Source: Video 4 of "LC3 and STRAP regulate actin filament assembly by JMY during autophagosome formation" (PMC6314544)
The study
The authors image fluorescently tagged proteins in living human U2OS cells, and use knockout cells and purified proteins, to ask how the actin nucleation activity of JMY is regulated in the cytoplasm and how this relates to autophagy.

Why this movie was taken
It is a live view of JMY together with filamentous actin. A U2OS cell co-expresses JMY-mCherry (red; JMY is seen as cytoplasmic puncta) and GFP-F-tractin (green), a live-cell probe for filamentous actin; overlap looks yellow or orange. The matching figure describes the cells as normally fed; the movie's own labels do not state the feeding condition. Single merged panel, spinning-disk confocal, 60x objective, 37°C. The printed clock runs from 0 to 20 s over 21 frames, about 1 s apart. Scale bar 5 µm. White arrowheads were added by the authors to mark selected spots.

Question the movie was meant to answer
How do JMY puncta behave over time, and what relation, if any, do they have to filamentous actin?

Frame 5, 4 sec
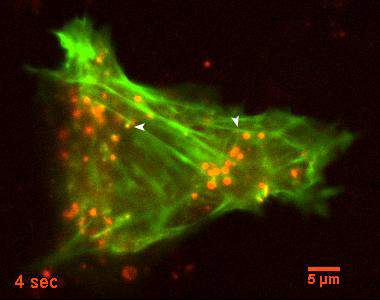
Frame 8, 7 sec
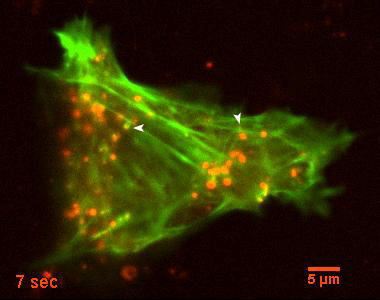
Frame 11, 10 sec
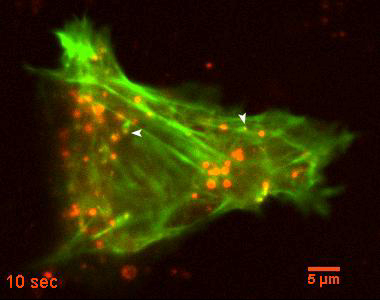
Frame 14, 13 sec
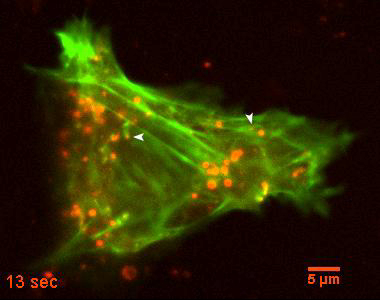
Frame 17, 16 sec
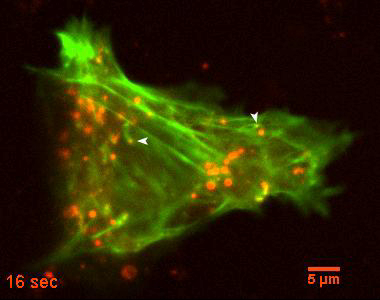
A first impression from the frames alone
Only small, faint JMY structures make tails; the JMY-rich bodies do not. Seen: both marked comets and the two unmarked ones have small heads, while large bright bodies stay tailless even when one runs about 3.4 µm. Inference: JMY amount is not the limiting factor. Large bodies may hold inhibited JMY, lack an activator or carry another membrane. A geometric reason is also possible: a small body breaks symmetry and escapes its actin shell more easily. Overexpression aggregates could account for the large bodies.

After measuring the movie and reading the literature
Both clear actin comets have small JMY heads
In one cell, the two clear actin-propelled JMY spots are small and five of six large JMY bodies that could be judged by eye show no tail, but small spots without tails and one large actin-linked body mean that no size rule is established.

The test this claim needs, blind scoring of tails against head size over many cells, could not be done: there is one cell with two clear comets, and my automatic tail score cannot separate tails from stress fibres.

What is seen. JMY is an actin nucleator found on cytoplasmic puncta. Both marked comet heads (2 of 2) are small, about 0.74 and 0.4-0.7 µm wide; 8 of 49 tracks are narrower than the first. Of six large bodies I could judge by eye, five have no tail. The sixth stays attached to an actin- and JMY-containing rod without travelling. One tailless large body moves back and forth over 6 µm at up to about 1.5 µm/s, perhaps by a motor (inference).

What speaks against a size rule. The first head is not faint: 22 of 49 tracks, including 6 of 20 large ones, have a lower peak. Seven of the eight narrower tracks moved no more than 1.1 µm (one lies outside the cell). Two of the five bodies I judged tailless score above the comet's minimum on the ring test, probably because of neighbouring actin. Red is saturated in most large bodies.

Other movies test motility, not tails. Moving JMY tracks are narrower in starved Video 1 (p=0.035, uncorrected), but not significantly so in Video 2 (p=0.07), Video 3 (p=0.57) or fed Video 1 (p=0.35). Video 5, which has actin, gave one moving track, wider than the median.

Likely explanation. The paper shows that JMY with STRAP and no LC3 is immobile, while JMY with LC3 and no STRAP moves, and that STRAP suppresses actin on LC3/JMY beads without removing JMY. That some bodies hold inhibited JMY is therefore the authors' own conclusion. Applying it to Video 4 is inference, as neither marker is present. My ratio measurements are mixed: STRAP/JMY is lower in motile tracks of Video 3, but higher in starved Video 1, and it does not rise with size. Geometry alone is disfavoured, since 4.5 µm JMY/LC3 beads build polarized networks and 5 µm ActA beads move.

The paper counts 66 ± 16% of puncta with tails; only two clear comets were confirmed here, so detection remains a serious rival.

Overall: a partly correct description of the known split between tailed and tailless JMY foci. A size or load effect is neither established nor excluded.

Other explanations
1. Pure geometry (small bodies break symmetry more easily), about 10%. For: 2 of 2 clear heads are small. Against: 4.5 µm lipid-coated beads with LC3 and JMY build polarized networks and STRAP suppresses them at the same bead size (text); 5 µm ActA beads break symmetry and move. Size was not varied in cells, and membrane bodies may differ from rigid beads.
2. Overexpression bodies or a late compartment, about 35% as a contributor (can coexist with the best explanation). For: JMY-mCherry is expressed; JMY colocalizes with Lamp1 under starvation plus bafilomycin (legend). Against: endogenous foci carry polarized actin, but that addresses tails, not large bodies. Untested here.
3. Detection: tails lost on fibres, out of focus or in compressed merged video, about 35% as a contributor. For: fibres score as high as tails; k25 and k23 score above comet A's minimum; the paper counts 66% of puncta with tails. Against: k29 and k22 look tailless and score low.
4. A microtubule motor carries the large mover, about 65% for that one body. For: reversal and steps to about 1.5 µm/s without visible tail, versus 0.35 µm/s for comets. No microtubule marker: untested.

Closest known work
Nearest, opened: PMC6314544 (source paper). Same cell and experiment; reports tailed and tailless JMY foci and explains them by LC3 activation and STRAP inhibition. Left as new: only a possible size or JMY-load dependence, which two clear comets do not establish.
PMC2738636 (opened, passages): 5 µm ActA beads break symmetry and move; bears on geometry, no JMY or membrane.
PMC4532831 (abstract in search only; reading refused as calls had ended): JMY reaches autophagosomes through its LC3-interacting region and regulates autophagy through actin nucleation.
PMC2921345 (abstract only): Toca-1 and N-WASP expression induces tubules and motile vesicles.

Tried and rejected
Ring tail score: rejected as a classifier, since fibres score as high, and it disagrees with the eye for k25 and k23. Actin shells around large bodies: not supported, green discs match bleed-through.
'Faint' heads: V2 motile tracks are dimmer (36.6 vs 60.6, p=0.013), but V1 starved is not significant (30 vs 46, p=0.37), V1 fed 11 vs 32 (p=0.06), and V3 goes the other way (54 vs 41, p=0.67).
Speed against width: V1 starved rho -0.15 (p=0.019), V3 -0.34, but V2 -0.08 (p=0.28), V1 fed +0.18 (p=0.07), V5 +0.14 (p=0.08). Net speed is inflated by localization noise for dim spots. Scales in these movies were set by eye from the bars, so absolute widths may be off by several percent; comparisons within a movie are unaffected.
A check gave no output and was redone. V5 recovered one motile track, so its null is uninformative. The large mover was lost by automatic linking and hand-seeded.

